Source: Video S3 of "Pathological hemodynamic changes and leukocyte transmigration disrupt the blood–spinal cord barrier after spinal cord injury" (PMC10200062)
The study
The authors give anaesthetised adult mice a weight-drop contusion injury of the exposed spinal cord at T12 and image the living cord, to study blood flow, white blood cells and leakage of the vessel barrier.

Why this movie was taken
It belongs to a drug test in which the nitric oxide donor diethylamine-NONOate, a vessel dilator, is applied topically to the injured cord. Plasma is labelled by intravenous 150 kDa FITC-dextran (green). It is a single-panel time-lapse from a CCD camera on a fluorescence microscope. The mice are probably wild-type C57BL/6. The paper says the main vessels on the dorsal side, the side imaged, are venous: a dorsal spinal vein and the dorsal ascending venules joining it; nothing is labelled in the frames. Scale bar 100 µm. The printed clock starts at zero but is corrupted in the last frame, so duration and frame interval are unknown. Whether frames before the drug are included is not stated.

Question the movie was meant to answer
How does blood move through these vessels after injury with NONOate applied, and does its movement or the vessels' appearance change during the recording?

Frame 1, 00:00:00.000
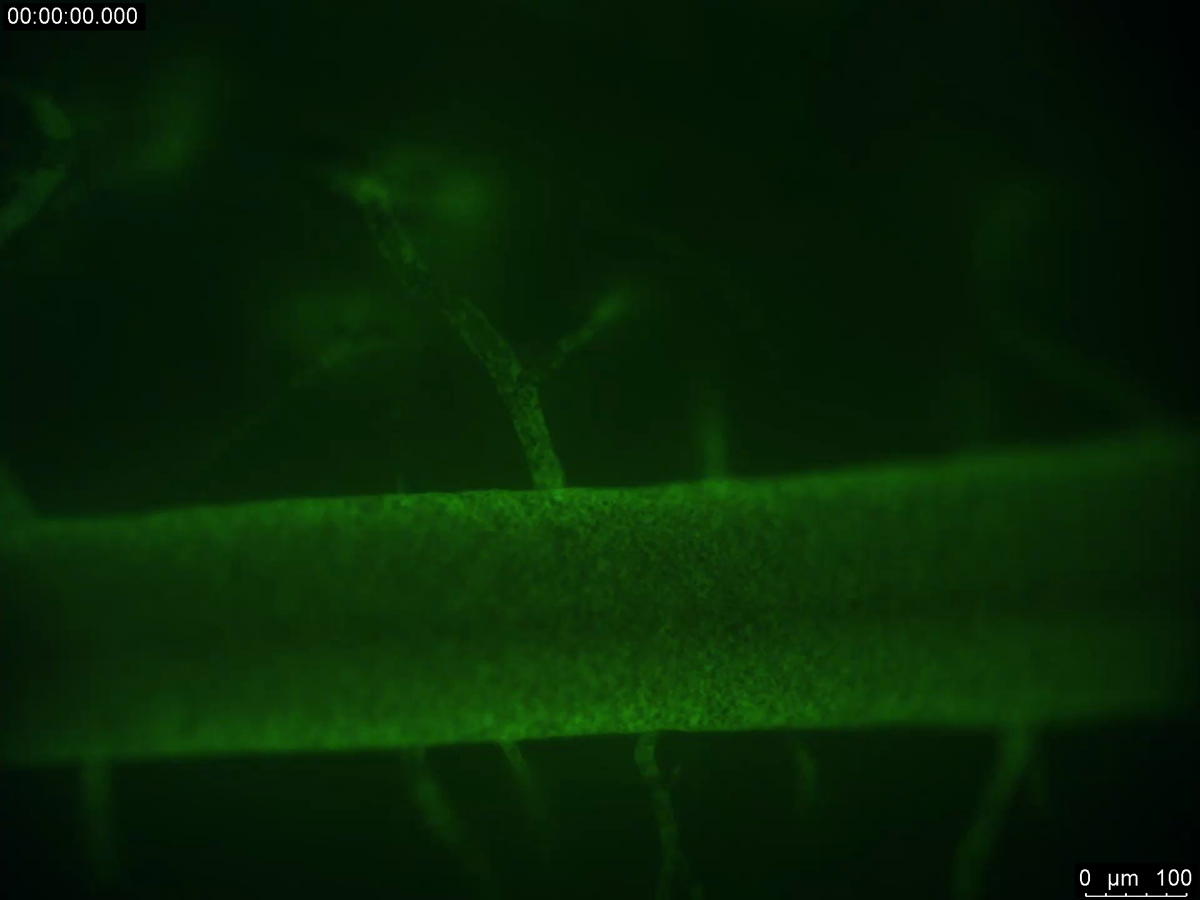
The dorsal venous drainage of an injured mouse spinal cord is in view: a large trunk, probably the dorsal spinal vein and roughly 240–265 µm wide, with much thinner side branches, probably dorsal ascending venules, joining it from both flanks; the largest is about 28 µm wide near the vein. Normally these venules carry blood up from the cord's capillaries into the vein (PMC11014502), driven by the arterial-to-venous pressure drop. Contusion can disturb this by damaging endothelium, compressing vessels or constricting those upstream. Diethylamine-NONOate releases nitric oxide, which raises cGMP in smooth muscle and pericytes and relaxes them. Venous walls have little muscle, so a drug effect here could come largely from changed inflow upstream or lower driving pressure.

The dextran fills the plasma, while red cells exclude it and appear as dark specks. Vein and venules are therefore open and blood-filled, with smooth, sharp borders. In the best-focused stretch of vein and in the largest venule, the specks are grainy rather than drawn into streaks, suggesting slow or stalled blood, although a short exposure could also freeze faster cells. The vein's darker core probably reflects more light-absorbing red cells along its axis. No patch of dextran spreads from a vessel edge, but the tissue has a diffuse glow of about half the vein's brightness, so earlier leakage cannot be excluded; hazy patches near the venule's far end may be deeper vessels. One frame cannot give flow speed or direction.

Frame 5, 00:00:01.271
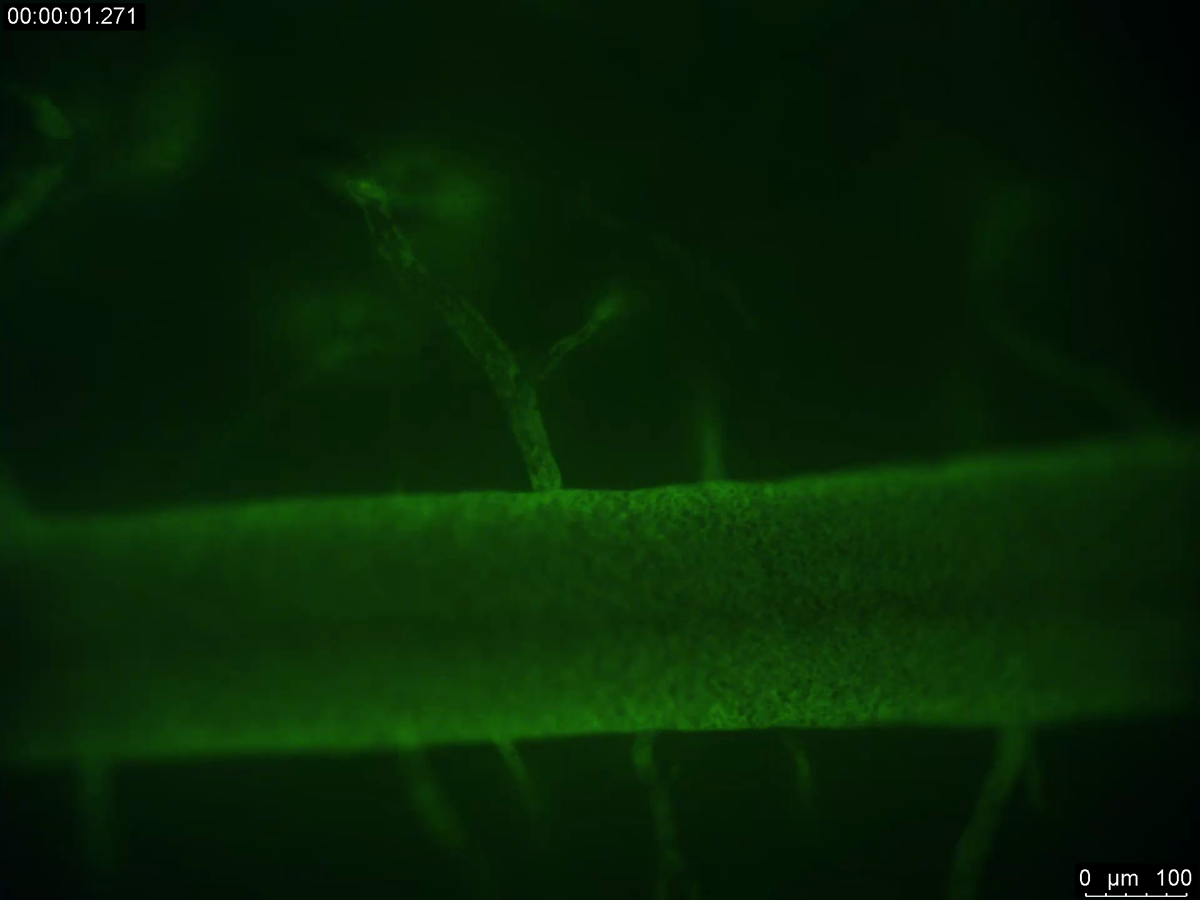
Blood in the injured cord's largest venule is nearly stalled. Its red cells keep a recognisable arrangement from view to view and creep toward the vein by only about 1 µm per 0.32 s, near 3 µm/s. In uninjured mouse cord even capillary red cells average about 1 mm/s (PMC11014502), so this venule is draining, but hundreds of times more slowly than would be expected.

The vein's near-surface cells also move slowly for part of the time. Between 0.3 and 1.0 s the whole pattern slides 6–8 µm per view, about 20–25 µm/s, along the vein toward the largest venule's junction. In the first and last views of the interval it cannot be matched, so faster movement may come between.

The vessels hold their calibre without new dextran haze, and 1.3 seconds is too short to judge a nitric oxide response. The sharply grained stretch of vein also shifts along the trunk and the small tributary's junction becomes clearer, probably because the cord moves through focus with breathing or pulsation rather than because blood advances or a vessel opens.

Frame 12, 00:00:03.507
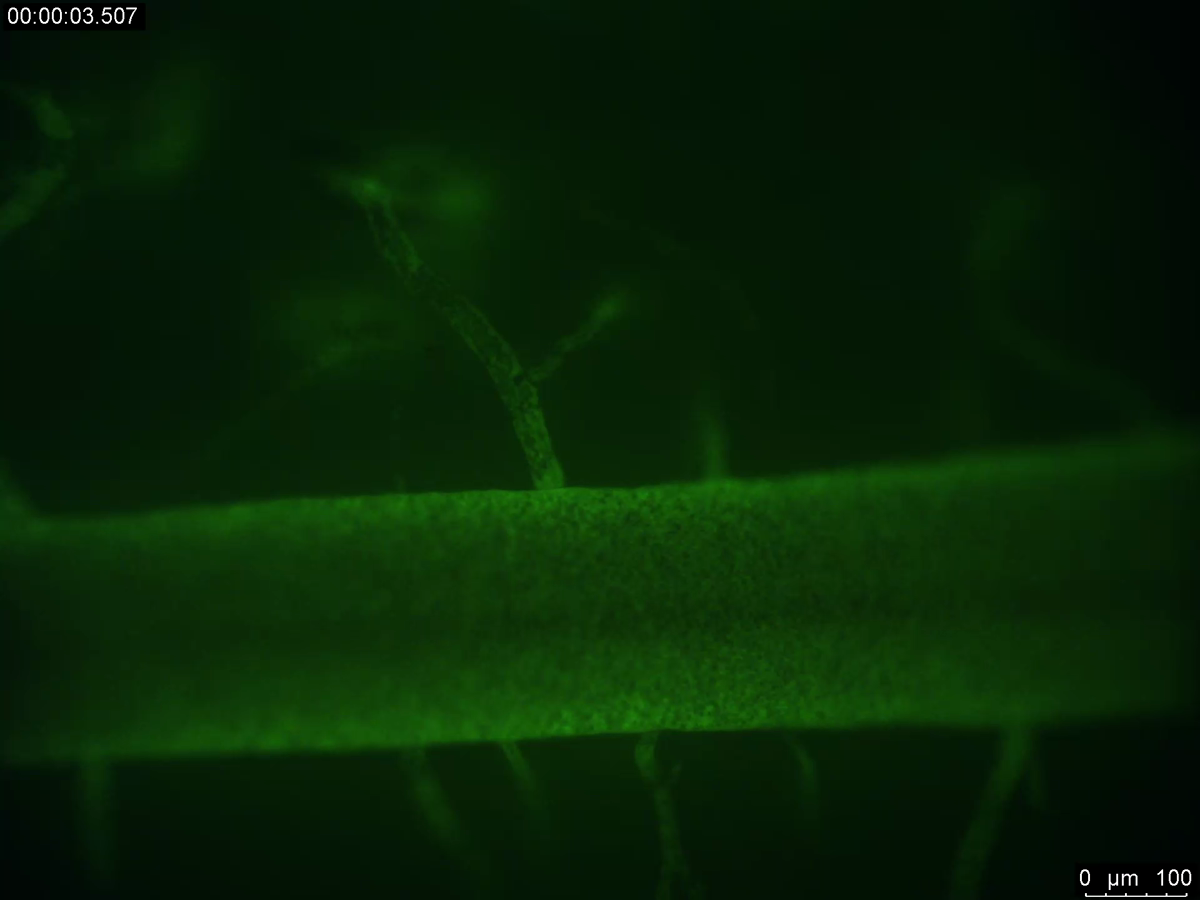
Blood keeps draining through the injured cord's largest venule at a near-standstill. Over these 2.2 seconds its red cells hold their arrangement and creep about 8 µm toward the vein, a steady 3–4 µm/s. Completely stalled cells would not advance, and normally flowing cells would be replaced between views, so this is very sluggish drainage.

The vein behaves less steadily. Its near-surface cells shift 0–6 µm per view toward the largest venule's junction, then go about 8 µm the other way between 3.2 and 3.5 s, after the whole cord has just shifted about 3 µm along the trunk. The cell reversal is larger than the cord's own movement, so the blood itself probably sloshes back briefly. In other intervals, when focus jumps, the pattern is lost.

The vein and its side branches keep their calibre, and no new dextran haze appears beside them. Steady venous width does not rule out nitric oxide acting on upstream arterioles. The sharply focused stretch moves back and forth along the trunk, fitting slight cord movement, perhaps from breathing, rather than a front of advancing blood.

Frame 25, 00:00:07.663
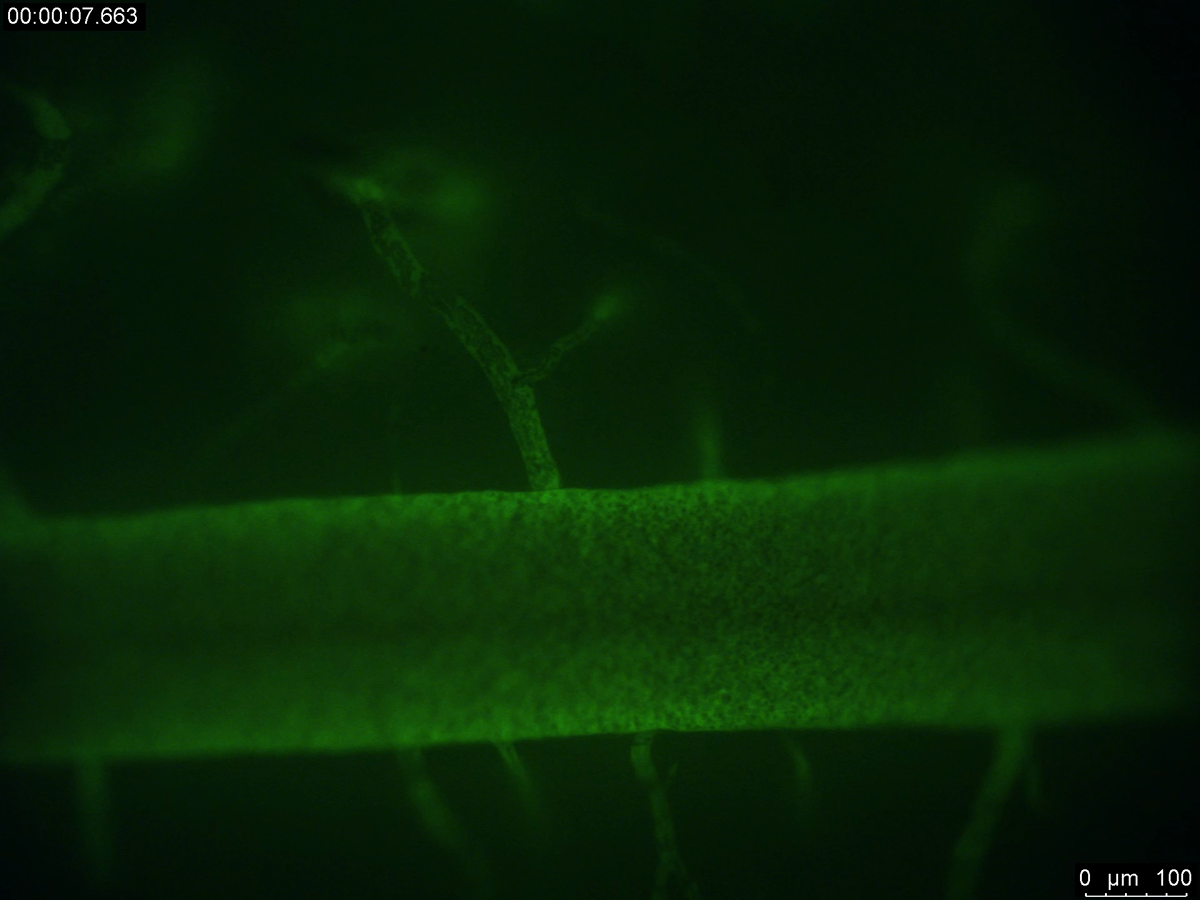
The injured cord's largest venule stays in slow drainage over these 4.2 seconds. Its red cells and plasma-rich patches remain recognisable and advance about 14 µm toward the vein, still near 3 µm/s. In its upper part, brighter plasma borders a darker core. Fast flow can concentrate cells along the axis, but at this low shear red cells also tend to aggregate (PMC6842957), so this pattern does not show brisk flow.

The vein's near-surface cells alternate small advances and retreats of up to about 8 µm per view, with a brief shift of the whole cord along the trunk near 6.1 s. Between these, some patterns cannot be matched.

A dim break midway along the venule stays in place while cells and plasma creep into and across it at about the same speed as elsewhere. A dip in the vessel or overlying material therefore fits better than a blocking clot.

The vein and venules show no sustained change in calibre, and no dextran haze spreads beside them. By nearly eight seconds there is no visible venous dilation or gross leak, but any nitric oxide response may have preceded the recording or lie in upstream arterioles.

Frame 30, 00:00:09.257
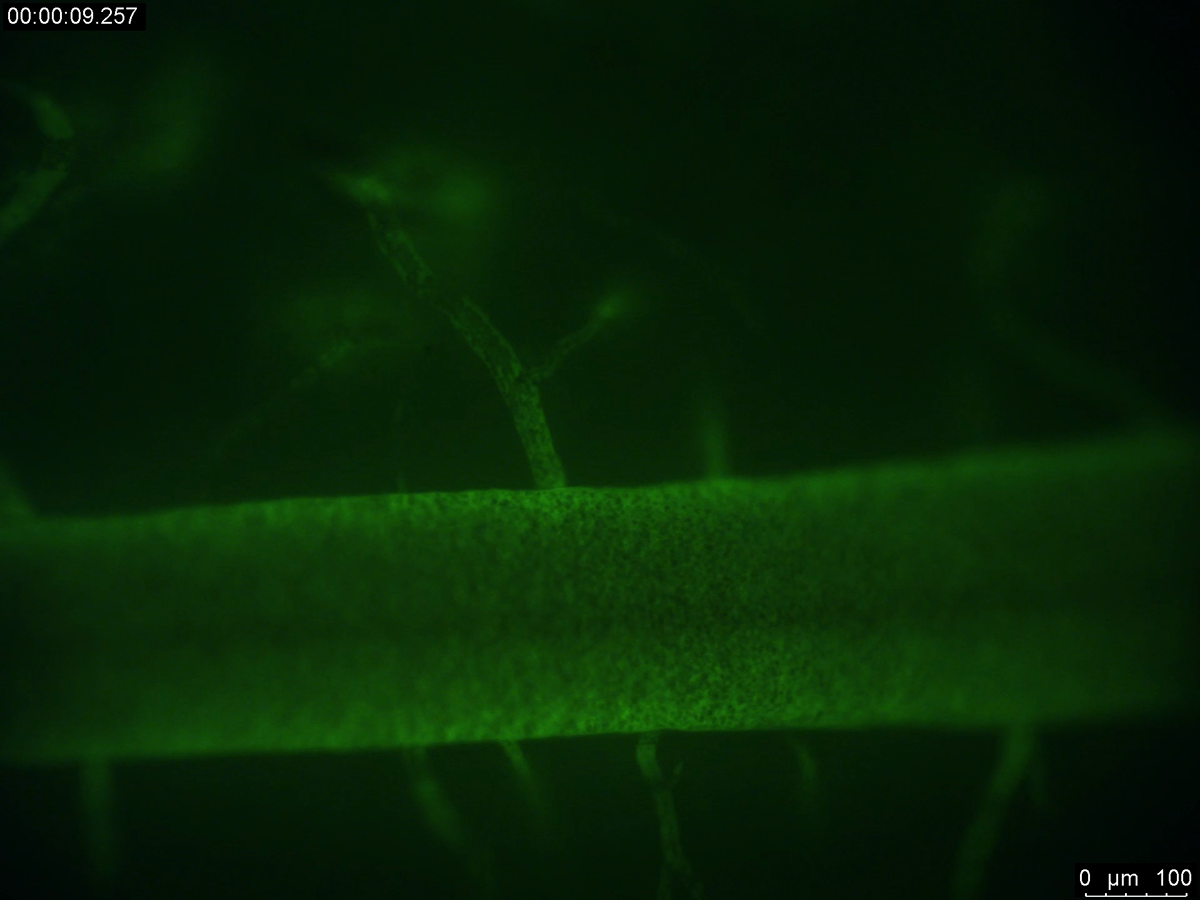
Blood in the vein moves to and fro while the largest venule keeps creeping. The vein's near-surface red cells advance toward the largest venule's junction by up to about 15 µm in one view, then are carried about 14 µm the other way in the next, relative to the cord, as far as the weak match allows. The venule's cells meanwhile advance about 5 µm toward the vein in the whole interval, still near 3 µm/s.

The reversal coincides with movement of the cord: the vein and all its branches shift together by nearly 5 µm along the trunk, the third such sway at intervals of about 3 s, after those near 3.2 and 6.1 s. All vessels moving together fits breathing or pulsation shifting the cord better than any vessel contracting. The same pressure swing could drive venous blood briefly backward, though this is a guess, and views 0.32 s apart may hide a faster true rhythm.

The dim break midway along the venule moves with the vessel and persists. Calibre holds, and no dextran haze grows beside the walls, though slow or slight leakage would not show on this timescale.

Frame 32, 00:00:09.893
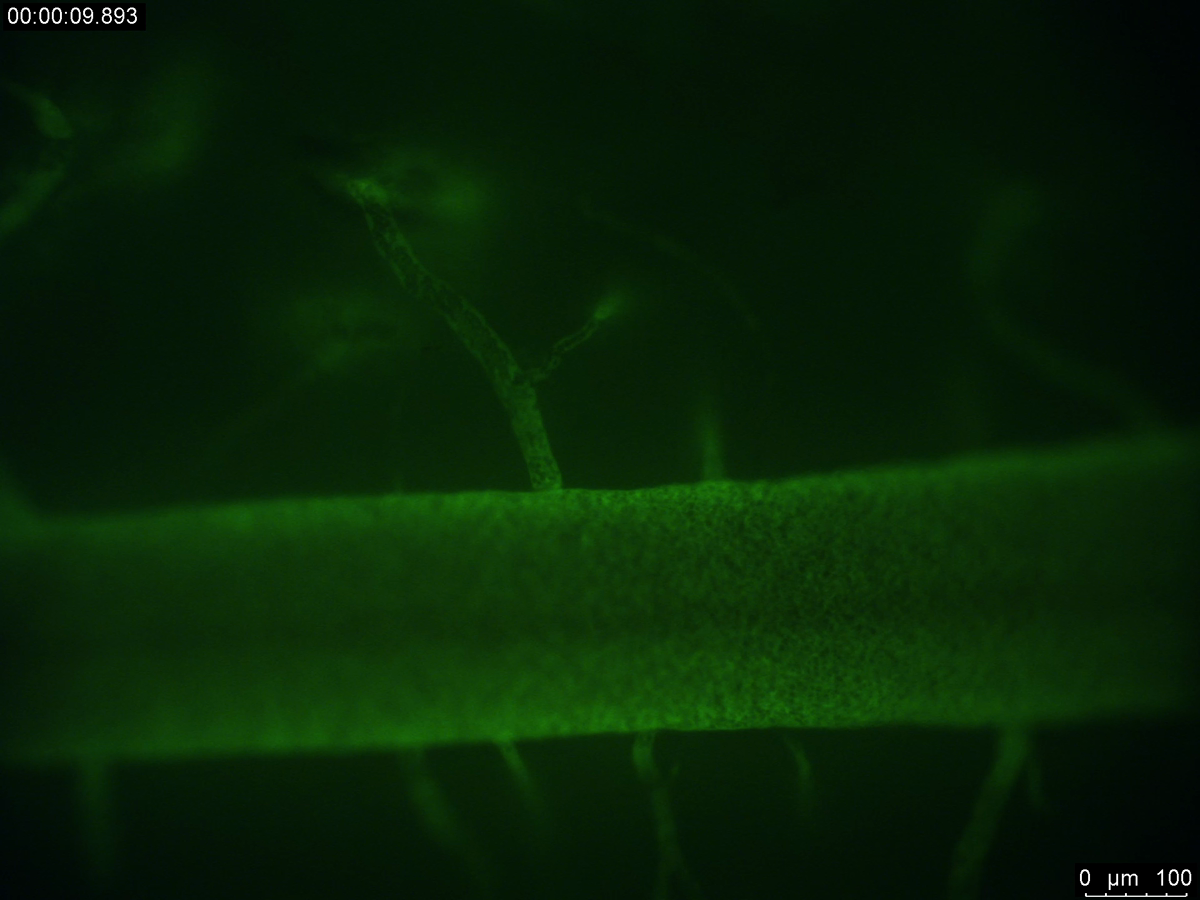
Blood in the main vein probably surges for a moment. Midway through this 0.64 s interval, its red cells are drawn out into short dashes parallel to the vein, while cells in the adjoining venule stay grainy and the vessel walls stay crisp. The dashes come just as the whole cord swings back about 2 µm from its sway. Cord movement alone should also smear the venule, so the dashes favour vein cells travelling during the exposure, perhaps rebounding after the brief reversal just before. They are round grains again by the end. The dashes show the axis of travel, and a weak match in the first step suggests movement toward the largest venule's junction.

The largest venule does not share the surge; its cells keep creeping toward the vein at about 3 µm/s.

The dim break in the largest venule fills in within one view and stays filled. This argues against a lodged clump, but whether a dip came into focus or the overlying material shifted cannot be told. The small tributary shows plasma along both walls and a darker, cell-rich core.

The vein and venules keep their calibre without new dextran haze, so there is still no visible venous dilation or leak.

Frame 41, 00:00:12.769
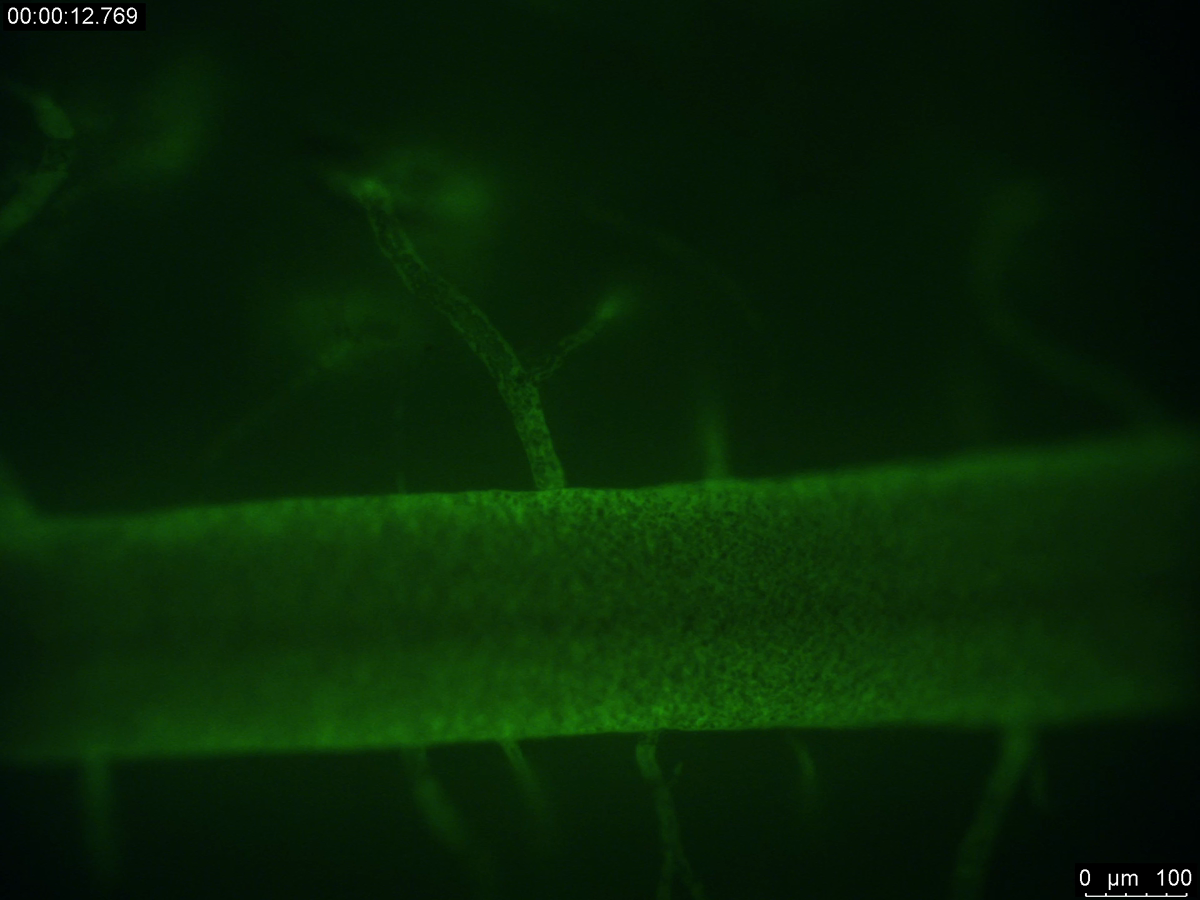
Blood keeps creeping through the injured cord's largest venule, advancing about 10 µm toward the vein over these 2.9 seconds, while the vein's blood moves in small, uneven steps. Near-surface cells in the vein mostly shift 2–14 µm per view toward the largest venule's junction, with one 8 µm step the other way after the preceding dashes. Clear dashes do not return. Some intervals cannot be matched, and views 0.3 s apart could miss changes within a heartbeat, which in mice lasts roughly 0.1–0.2 s.

The grains in the trunk are probably cells near its upper wall, because blood deeper in such a wide vein is out of focus and absorbs light. Wall drag slows this layer, so these steps need not give the speed of the core; cells seen away from the side walls do move slightly further than those beside them.

The cord sways along the trunk again near 12.8 s, 3.5 s after the last time. The vein and venules hold their calibre, and no dextran haze builds up beside them. By nearly 13 seconds there is still no visible venous dilation or gross leak; the shifting sharp zone and fading small tributary fit cord movement through focus.

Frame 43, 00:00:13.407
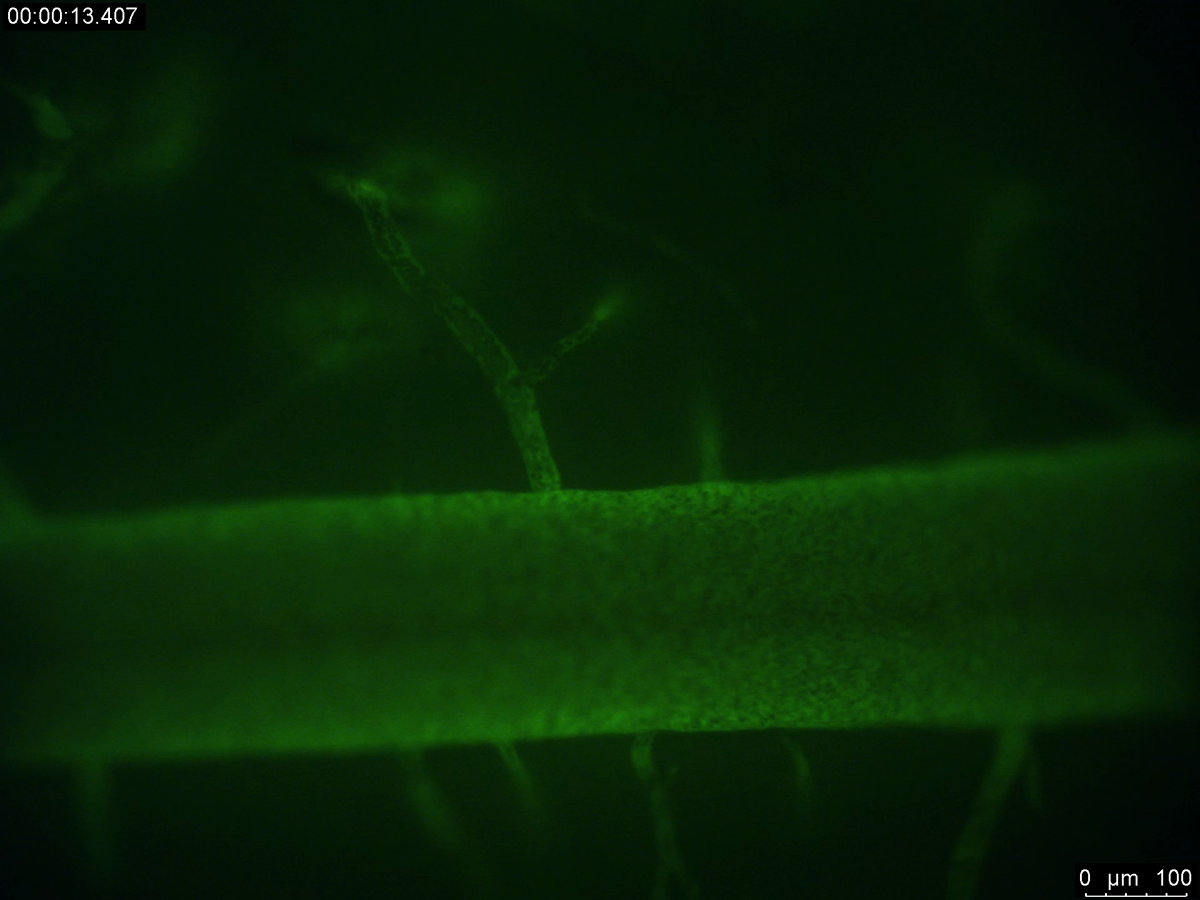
Red cells in the main vein probably surge along it again. They look round at first and shift only about 5 µm relative to the cord, away from the largest venule's junction. In the last view they are drawn into short dashes parallel to the vein, most clearly near its walls. As with the first dashes, this comes while the whole cord swings back, now by about 3 µm. That swing could stretch the grains too, but the side venules' walls stay crisp and the largest venule's cells are not smeared along the trunk, so travel during the exposure remains the better explanation.

The two sightings are 3.8 s apart and each falls on the return of a sway, which suggests that one pressure swing, perhaps breathing, both moves the cord and drives the vein's blood. They do not show a NONOate effect. The largest venule does not join in; its cells still creep toward the vein at about 3 µm/s.

The vein and venules keep their calibre, and no dextran haze spreads beside them. A faint thin vessel beyond the small tributary becomes clearer, more likely through refocusing than new perfusion.

